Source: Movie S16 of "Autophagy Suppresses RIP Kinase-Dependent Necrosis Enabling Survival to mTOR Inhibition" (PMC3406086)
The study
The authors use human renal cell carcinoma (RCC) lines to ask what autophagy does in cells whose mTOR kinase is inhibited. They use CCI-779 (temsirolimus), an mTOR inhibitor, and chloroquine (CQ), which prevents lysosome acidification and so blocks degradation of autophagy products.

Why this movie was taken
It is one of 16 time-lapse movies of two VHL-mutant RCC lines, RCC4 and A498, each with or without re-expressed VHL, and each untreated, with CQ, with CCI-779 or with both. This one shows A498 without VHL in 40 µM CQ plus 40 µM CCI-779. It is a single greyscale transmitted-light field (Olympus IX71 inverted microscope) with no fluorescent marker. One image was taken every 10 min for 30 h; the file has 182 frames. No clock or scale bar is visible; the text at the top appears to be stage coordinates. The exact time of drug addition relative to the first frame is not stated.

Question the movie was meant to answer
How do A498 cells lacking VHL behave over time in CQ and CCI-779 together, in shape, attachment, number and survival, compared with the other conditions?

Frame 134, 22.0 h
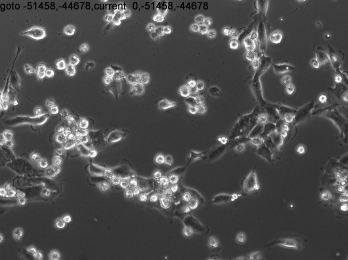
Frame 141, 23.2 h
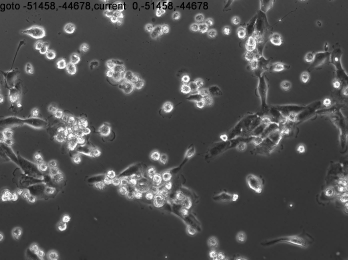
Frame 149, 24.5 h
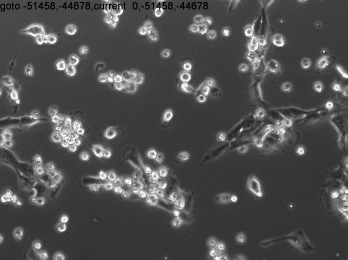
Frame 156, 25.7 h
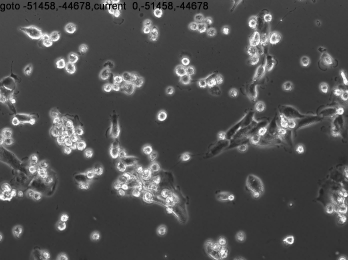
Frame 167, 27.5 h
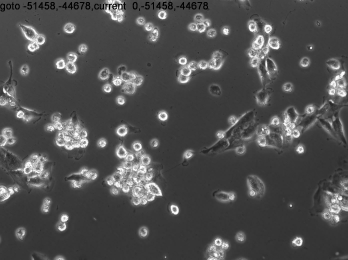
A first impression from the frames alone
A fully rounded cell re-polarises into a spindle, then rounds again. Seen: this cell is a refractile ball at 23.2 h but keeps a thin dark-edged skirt. It is eccentric with a protruding front at 23.9-24.7 h, an extended spindle at about 25.2-25.7 h, a bar at 26.4-26.5 h and a ball again by 27.5 h. Established: respreading needs an intact membrane, ATP, actin assembly and adhesion. Inference: in two drugs, rounding can be a reversible failure of adhesion against contraction rather than an endpoint of death. Counts of refractile cells would then overstate killing, and drug washout might rescue some of them.

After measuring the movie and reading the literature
A crawling cell contracts and re-spreads despite two drugs
One kidney cancer cell in two drugs repeatedly pulls itself compact and stretches out again, but it keeps an attached, ruffling edge, so it looks like a still-living crawling cell rather than a dying ball that came back.

What could not be tested comes first: there is no permeability dye, caspase reporter or washout, and no isolated untreated A498 cell for comparison. Nothing here shows that a dying cell recovered, or that the drugs cause the behaviour.

The shape change is real, and it is one cell (1 of 1). It is compact at 23.2 h, stretched at about 25-26 h, nearly round at 26.0 h, stretched again at about 26.4-27 h, and compact by 27.5 h. Aspect ratio runs 1.17, 2.06, 1.09, 2.19, 1.09 at frames 141, 155, 158, 161 and 167. No frozen or spliced frames explain it. Segmentation failed in several frames, where identity rests on eye.

'Fully rounded' is wrong. In compact phases the cell keeps a dark-edged skirt or a retraction fibre, still visible at the end. At 23.2 h it is larger and less refractile than later. It was elongated shortly before, and probably cycled earlier too. The cell below comes closer to the claim: a tethered ball at frames 154-155, flat by 158-160, a ball by 166. One further case appears in S12. That makes three clear cells in two movies. None was clear in the 14 of 22 S8 candidates displayed.

Whether balls without an adherent edge can return is open. About 2 of 44 ball tracks elongated, both with an edge, but that survey missed the target and its neighbour, so it cannot serve as a negative. Isolated balls looked unchanged for over 13 h at roughly hourly sampling. At least one ball abruptly becomes a swollen, dim remnant; a detector flagged 13 such dimmings here, not all inspected. Rupture after a period of rounding is my inference.

The best reading is ordinary: a live survivor on bare substrate contracts and protrudes again. RhoB-depleted cells show the same cycle during migration (PMC3376739), and partial adhesion loss is known to cause rounding in viable cells that can respread (PMC10165398). What is left as new is only the drug setting.

The source passages and figures viewed, including Fig S1B, do not describe it; Figs 1, 4-6 and S4-S6 were not opened. The paper's viability data use trypan blue and clonogenic recovery, not refractile counts, so the suggested overstatement of killing does not bear on those numbers. Low interest.

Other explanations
(1) Reversal of a committed death programme, about 3%: the cell re-extends in drug, but no sign of prior commitment is seen; lamella persists. The paper's low caspase-3 cleavage is from RCC4, not A498.
(2) Identity swap with a neighbour, about 2%: contours merge the pair around 158, but both cells are separately visible in every frame of a check from 152 to 167, and in a check.
(3) Mitotic rounding, about 2%: one cell in and one out, repeated cycles, no daughters.
(4) Drug-specific reversible adhesion failure, about 8%: compatible with the images, but no isolated control cells exist to compare.

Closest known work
Nearest: PMC3376739 (passages opened). RhoB-depleted cells frequently round up during migration, then extend new protrusions and move again. Same round/re-protrude cycle; differs in perturbation and cell line. Left as new: only that 3 cells do so in CQ plus CCI-779. PMC10165398 (passages opened): partial adhesion loss triggers myosin-dependent rounding, and cells remain viable and can respread; differs by Accutase. PMC6170572 (passages opened): review of recovery from apoptosis and necroptosis, after stimulus removal or biosensor switch-off; here drugs stay on and commitment is not shown. PMC7073004 (search abstract only): treated cells misread as dead. PMC4669778: keyword read gave no match.

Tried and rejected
Round-to-elongated detector: main 23, S12 20, S8 22 candidates. Most montaged ones were merging blobs, dim remnants, neighbours or low-contrast cells. It lists no event for the target, so it missed the known case and gives neither a rate nor a negative. Ball survey also omits the target and its neighbour. First automatic track jumped to a neighbour and was replaced by seeded tracking, which also failed in some frames. Gradient footprint and reference dark-ring scores were unusable. Single drugs and untreated cells could not be compared because the fields are confluent.

